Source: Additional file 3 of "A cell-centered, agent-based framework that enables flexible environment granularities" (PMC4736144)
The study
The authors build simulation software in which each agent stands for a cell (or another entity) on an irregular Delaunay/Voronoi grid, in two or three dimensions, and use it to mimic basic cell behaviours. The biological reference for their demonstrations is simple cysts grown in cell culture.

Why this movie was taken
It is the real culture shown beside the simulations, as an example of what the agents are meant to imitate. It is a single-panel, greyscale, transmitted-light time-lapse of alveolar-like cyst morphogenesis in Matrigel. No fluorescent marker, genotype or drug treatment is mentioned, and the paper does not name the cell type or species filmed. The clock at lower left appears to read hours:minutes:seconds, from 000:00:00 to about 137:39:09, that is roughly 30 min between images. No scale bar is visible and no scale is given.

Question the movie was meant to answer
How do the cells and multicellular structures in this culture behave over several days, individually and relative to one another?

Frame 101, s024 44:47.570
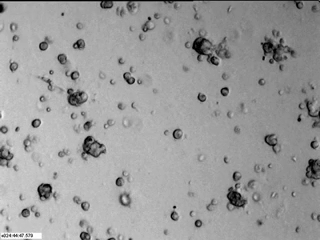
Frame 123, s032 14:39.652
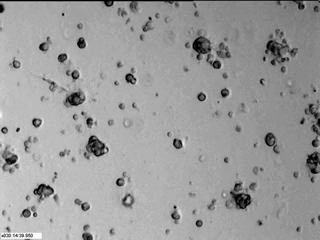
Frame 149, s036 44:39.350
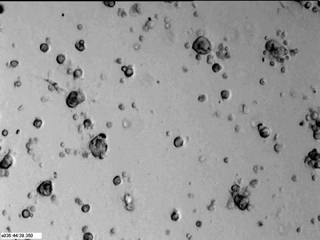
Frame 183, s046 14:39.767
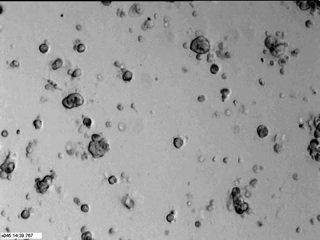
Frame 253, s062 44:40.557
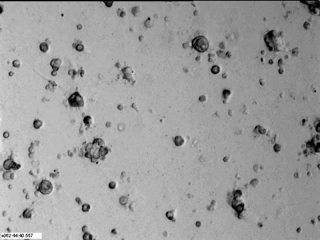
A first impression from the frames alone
Smooth, sealed states of one aggregate recur roughly once a day. Seen: the mass is relatively smooth-rimmed near 25, 50, 78, 103-107 and 129 h, and lobed or frayed near 30, 62-74, 93, 113-122 and 137 h. The smooth states are therefore spaced about 24-28 h apart. Caveats: there are few cycles, they were picked by eye after the fact, and a fairly even oval near 37 h does not fit. Inference: a slow mechanical relaxation cycle (tension build-up, rim failure, resealing), fluid inflation and leakage, a circadian influence or a culture-handling schedule could each set such a time scale. The lower-left clump is out of step (smooth at 54-64 h while this mass is a rosette), which favours a local cycle over a clock shared by the whole culture.

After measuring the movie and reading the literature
Lung-like cyst loosens and re-rounds, not daily
One cell cluster in gel lost and regained its smooth outline, but in only two clear bouts separated by very unequal smooth periods, so there is no evidence of a once-a-day cycle.

The culture shows single cells gathering into aggregates that become cyst-like. One aggregate was said to turn smooth about once a day. It does change shape, but 2 clear rough bouts in 1 aggregate do not make a daily cycle, and 0 of 4 aggregates show one convincingly.

The sealing, leakage and tension behind the proposed cycle cannot be tested in this unlabelled movie. Only the outline is seen.

The clock shows 15 min per frame, with one gap at 65.0-66.15 h. I scored 57 shuffled, rotated views and traced the outline with a contour meant to avoid satellite cells. Both show two rough episodes. At 59-76 h the aggregate is an all-round rosette of bulging cells. At 86-98 h it opens on one side, close to a neighbour.

The rest of the timetable fails. The view at 25 h is not clearly smooth, and those at 113-122 h and 137 h are no rougher than several 'smooth' ones. After 110 h the change is mostly a pale and a dark side moving round. Smooth or intermediate runs last about 26, 6 and at least 36 h, the variation the first reader named as a refutation.

Against red noise the blind score (p=0.36) and area (p=0.71) have no daily component; an injected 26 h cycle is found easily. Some results go the other way. Outline solidity gives band p=0.035 and roughness a global p of 0.036, but both peak at 32-33 h and reflect two troughs 29 h apart. A single control cell gives an equally strong long-period fit, so the contour is too noisy to carry that claim. The other aggregates give p of 0.35, 0.40 and 0.10.

By scoring, one neighbour stays round and two have a single long rough bout, which speaks against a shared clock. This aggregate frayed before the handling gap. It is out of step with the lower-left clump at 58-64 h, but both are rough at about 75 h.

The source paper describes only rotation and movement. Unsynchronised rupture and recovery of organoids is known, though faster.

What remains is slow, irregular loosening and re-rounding, shown by both measures in one aggregate. In two others the loss is supported, but the contour test did not clearly confirm recovery. My blinding was imperfect, the measures agree only modestly (rho 0.35), and this is one field of view.

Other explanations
1. Slow mechanical cycle (tension, rim failure, resealing) with a characteristic time: about 8%. For: M1 troughs 29 h apart. Against: unequal smooth runs, different-looking bouts, no second bout scored in M2 or M5, none in M3.
2. Circadian influence: about 2%. No significant 22-30 h component in M2, M5 or M3. M3's best period is 22 h (R2 0.26, p 0.10), which I note against my reading, although its blind score never leaves 4-5. Blind-score correlations of M1 with M2, M5 and M3 are 0.30, 0.18 and -0.01.
3. Culture handling: about 5%. One clock break (65.0-66.15 h), not a daily schedule. M1 was a rosette before it and M2 was becoming irregular by about 62-64 h; M5 frays only from about 66 h, so a contribution to M5 is possible.
4. Rotation or focus alone: about 5% for the two main bouts, higher after 100 h. Global sharpness is steady after about 20 h and drift is slow. The rosette shows individual bulging cells for 16 h.
5. Fluid inflation and leakage: untested. M1 area has no 22-30 h component (p=0.71). Abrupt collapse was not tested for.
The 'out of step' argument is only partly right: M5 is smooth at 58-64 h while M1 is a rosette, but M1, M2 and M5 are all rough at about 75 h.

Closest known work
Nearest opened: PMC7903752. Pancreas-derived organoids show size oscillations, modelled as pressure rupture and re-expansion: 2-7 events in 6 days, each lasting 0.5-2 h, unsynchronised. Same: repeated unsynchronised loss and recovery. Differs: abrupt volume drops in proliferating hollow organoids, not 12-16 h bouts of lobing.
PMC2653231 (opened): primary human alveolar type II cells in Matrigel, imaged every 15 min over six days from 8 h after plating; probably the same kind of recording (inference). Same: aggregation, cluster movement, fusion, cells shifting within clusters. Differs: cysts are summarised as roundish without dimples; the passages read mention no reversible fraying and no rhythm.
PMC6514079 (opened): chicken intestinal organoids migrate, rotate and fuse, changing their shape; it cites spontaneous rupture, rotation and fusion of gastric spheroids (Sebrell 2018, not found in search).
Search openings only: PMC10903482 (oscillatory cell migration and rotation in mammary organoids) and PMC4142732 (circadian PER2 rhythms in intestinal organoids).
Left as new: at most, slow irregular loosening and re-rounding in 1 or 2 aggregates of this culture type; no rhythm.

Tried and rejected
First tracking attempts followed the wrong object or jumped to satellites and were discarded. Threshold masks merged M1 with neighbours at about 47-49 h and 92-111 h, so those solidity dips are artefacts. Duplicate frames, drift and focus loss do not explain the bouts. A daily handling schedule was rejected: one clock gap. Background speckle did not rise at the gap. Recovery of outline in M2 and M5 was tested with the contour and not clearly confirmed. Searches for circadian or daily cyst-shape cycles found no match.

